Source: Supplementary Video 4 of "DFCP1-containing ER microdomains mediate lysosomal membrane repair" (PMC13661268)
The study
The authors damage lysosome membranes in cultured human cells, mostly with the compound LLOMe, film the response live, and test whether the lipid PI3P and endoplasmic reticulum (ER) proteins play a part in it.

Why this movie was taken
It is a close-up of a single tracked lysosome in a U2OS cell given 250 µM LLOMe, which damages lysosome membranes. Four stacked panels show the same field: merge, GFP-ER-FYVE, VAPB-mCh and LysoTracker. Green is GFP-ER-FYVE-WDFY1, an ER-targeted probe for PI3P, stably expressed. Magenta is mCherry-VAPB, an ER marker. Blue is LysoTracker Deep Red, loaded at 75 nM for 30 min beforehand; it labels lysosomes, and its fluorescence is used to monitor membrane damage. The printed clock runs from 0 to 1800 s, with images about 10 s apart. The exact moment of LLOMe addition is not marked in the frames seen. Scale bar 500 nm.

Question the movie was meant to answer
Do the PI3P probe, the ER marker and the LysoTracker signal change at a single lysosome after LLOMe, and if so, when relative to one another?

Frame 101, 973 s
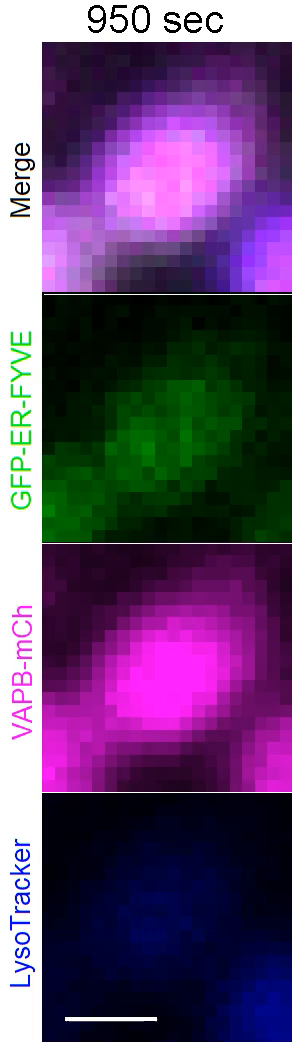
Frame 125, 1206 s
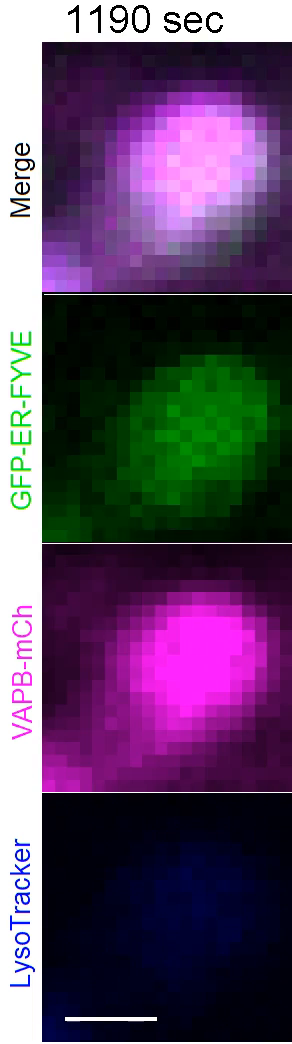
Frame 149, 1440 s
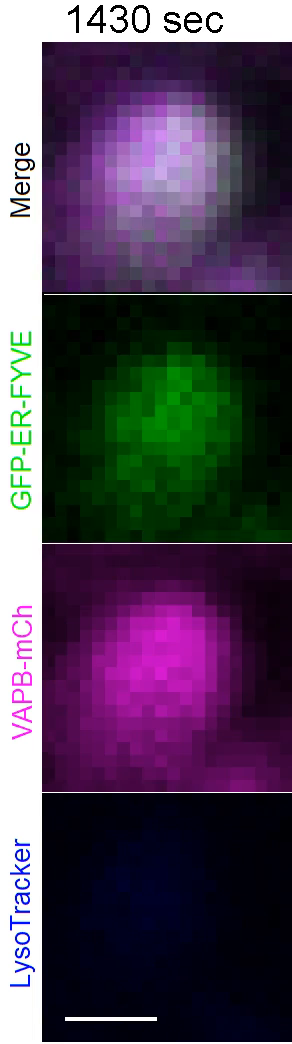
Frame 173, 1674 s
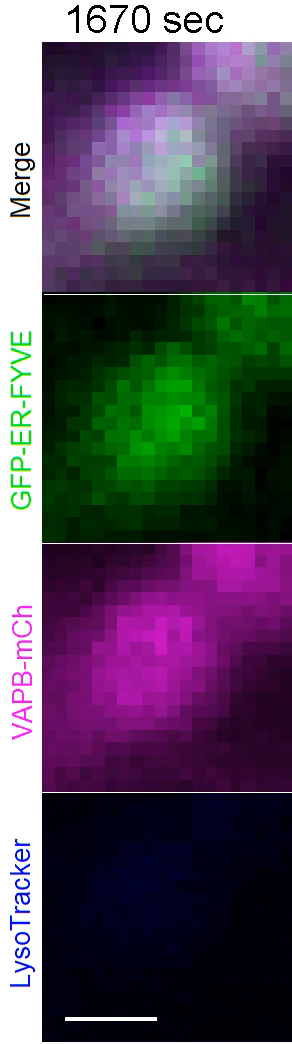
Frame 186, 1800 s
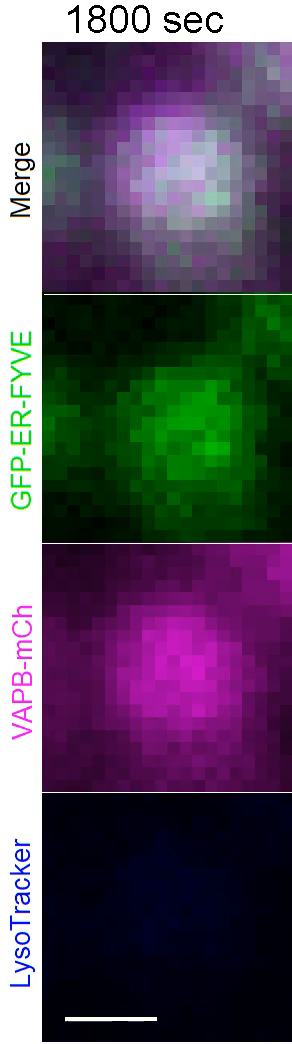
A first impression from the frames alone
The PI3P probe persists and rises while VAPB thins on the same lysosome. Frames: the VAPB core is saturated to about 1210 s, is weaker at 1270 s, partly recovers at 1370 s and 1480 s, and is mid-level from 1530 s to 1800 s. FYVE holds or brightens, with its strongest patch at 1690 s, and the merge shifts toward the probe. Defocus should dim both. The notes find VAPB steady in the ER network of the same cell, so general mCherry bleaching is unlikely. Inference: both proteins are ER-anchored, so the ER at the contact may be changing composition. VAPB-rich tethers may be replaced by PI3P-held contacts, or VAPB may be displaced while the probe is trapped by PI3P. The probe could itself compete for PI3P or stabilise the contact. Loss of donor quenching of GFP by nearby mCherry could add to the FYVE rise.

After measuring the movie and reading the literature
PI3P probe outlasts VAPB on damaged lysosomes
On damaged lysosomes in one filmed cell field, the ER protein VAPB gathers and then partly fades, while a probe for the lipid PI3P stays or keeps building up.

The tests that would establish a cause could not be run: there is no inert ER marker, no PI3P-dead probe, no fluorophore swap and no PI4P probe in these movies. What follows is about what is seen.

When LLOMe breaks a lysosome, ER carrying the tether protein VAPB gathers on it together with an ER-targeted PI3P probe. The source paper describes joint accumulation. The question is whether they later part company.

On the one lysosome of the main movie they do. VAPB is clipped from about 750 to 1250 s, but in a nearly unclipped rim it falls from 144 to 83 between 800-999 s and 1600-1799 s, while the probe goes from 47 to 67. After 1260 s the core probe mostly holds and rises only at the end. The brief dips noted by the first reader are shared by both channels (r=0.79) and look like focus or motion. LysoTracker does not return.

In Video 3, probably the same field, the probe/VAPB ratio rises on 9 of 9 long tracks, but a clear fall in VAPB with a clear rise in probe occurs on 6 of 9. One track gains VAPB. Aligned to the VAPB peak, the probe rises in 11 of 14 tracks and falls in 3.

Bleaching deserves more weight than I first gave it. My masked ER measure lost 8%, but unthresholded boxes lose a median 16%, unevenly, as the cell retracts; the brightest network pixels lose 9%. That is less than the rim's 42%, and 5 of 12 boxes are stable. VAPB falls are not steady in clock time, but they do cluster at 1100-1400 s (10 of 12 tracks), so a shared focus change may contribute.

An optical origin for the probe signal is less likely. It rises in cells without mCherry-VAPB, and in one Video 6 crop it drops across SAR405 addition while LAMP1 does not. Energy transfer was not tested directly.

The best reading, at about 65%, is that VAPB-rich contact is partly transient and the PI3P signal longer-lived. Falling PI4P is a plausible cause, since more PI4P gives more lysosomal VAPB, but it was not imaged. Replacement of one tether by another is not shown, and the late probe could sit on a nearby phagophore or endosome. In Video 21 VPS13C stays while DFCP1 comes and goes, so loss of VAPB need not mean loss of contact.

Transient contact proteins are already known (VPS13C in HeLa; BLTP3A). What may be new is VAPB leaving while PI3P stays, unless Fig. 1c, which plots 55 lysosomes and could not be opened, already shows it.

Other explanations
1. mCherry bleaching as the main cause, about 12%. For: ER network down about 9-16%. Against: unclipped rim falls about 42%, median peak-aligned puncta fall is to 0.59, 5 of 12 ER boxes are stable, and half the tracks do not fall at 1400-1700 s. A slowly exchanging contact pool that bleaches faster is not excluded.
2. Focus, shape or tracking errors, about 10% for the trend. They explain the shared dips (r=0.79) and probably some Video 3 tracks (one falls 28 to 4); they would not lower VAPB while raising FYVE.
3. Clipping, <5%: unclipped rim, frames and 7 tracks agree.
4. Less GFP-to-mCherry energy transfer as the main cause, <10%, untested. Probe spots also rise without mCherry-VAPB in Video 2, from 259 (frame 21) to 792 (frame 65), though the first frame was 462 before a dip, partly focus.
5. pH de-quenching of GFP, about 5%. LysoTracker was lost long before. In Video 6 the probe falls from 135 to 74 then about 45 across the SAR405 cards while mCherry-LAMP1 does not fall (182 to 174). That is one crop whose green signal sits partly on neighbours.
6. Late probe on another PI3P membrane nearby (phagophore, omegasome, endosome), about 25% as part of the signal; can coexist with the best reading.
7. The probe displaces VAPB or stabilises PI3P, about 10%, untested.

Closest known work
Nearest: PMC13661268 (source, opened). Same: same movie, joint arrival, VAPB before DFCP1. Left as possibly new: the later loss of VAPB with the probe kept, unless Fig. 1c plots it.
PMC12081312 (passages opened): mCh-VAPB enriches with VPS13C after LLOMe; VPS13C is transient in HeLa (peak about 10 min) but lasts at least 30 min in two other lines. Differs: no PI3P probe; no VAPB departure in the passages read.
PMC13328759 (passages opened): VAPA wrapping at 10 min depends on VPS13C and PI4K2A; fixed time, no PI3P comparison in passages read.
PMC7617826 (passages opened): lysosomal VAPB at 15 min LLOMe, more when PI4P is raised; fixed time.
PMC11463362 (passages opened): BLTP3A leaves damaged lysosomes and returns; different protein.
PMC10561555 (abstract only): CASM and ATG2 after damage.

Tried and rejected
My first bleaching control (-8%) was biased by its intensity mask and was replaced by fixed boxes and top-pixel counts, which show larger and uneven loss. 'Asynchrony excludes bleaching' was weakened: falls cluster at 1100-1400 s. Peak-aligned falls were not used as proof, since choosing the peak forces a fall. Clipping was tested by rim and unclipped frames. LUT bleed (green/red 0.13) was subtracted at 0.15 in the Video 3 tracks. Whole-movie mean VAPB in Video 3 falls from 22.7 to 17.5, and the area fraction covered by network from 0.45 to 0.33, consistent with retraction plus some bleaching. Video 21 (1 inset lysosome): VPS13C stays as a ring while DFCP1 comes and goes within 400 s, the reverse of a simple 'all VAP-linked tethers leave' story. mCherry-LAMP1 in Video 6 was not used as a bleach standard because the crop moves.

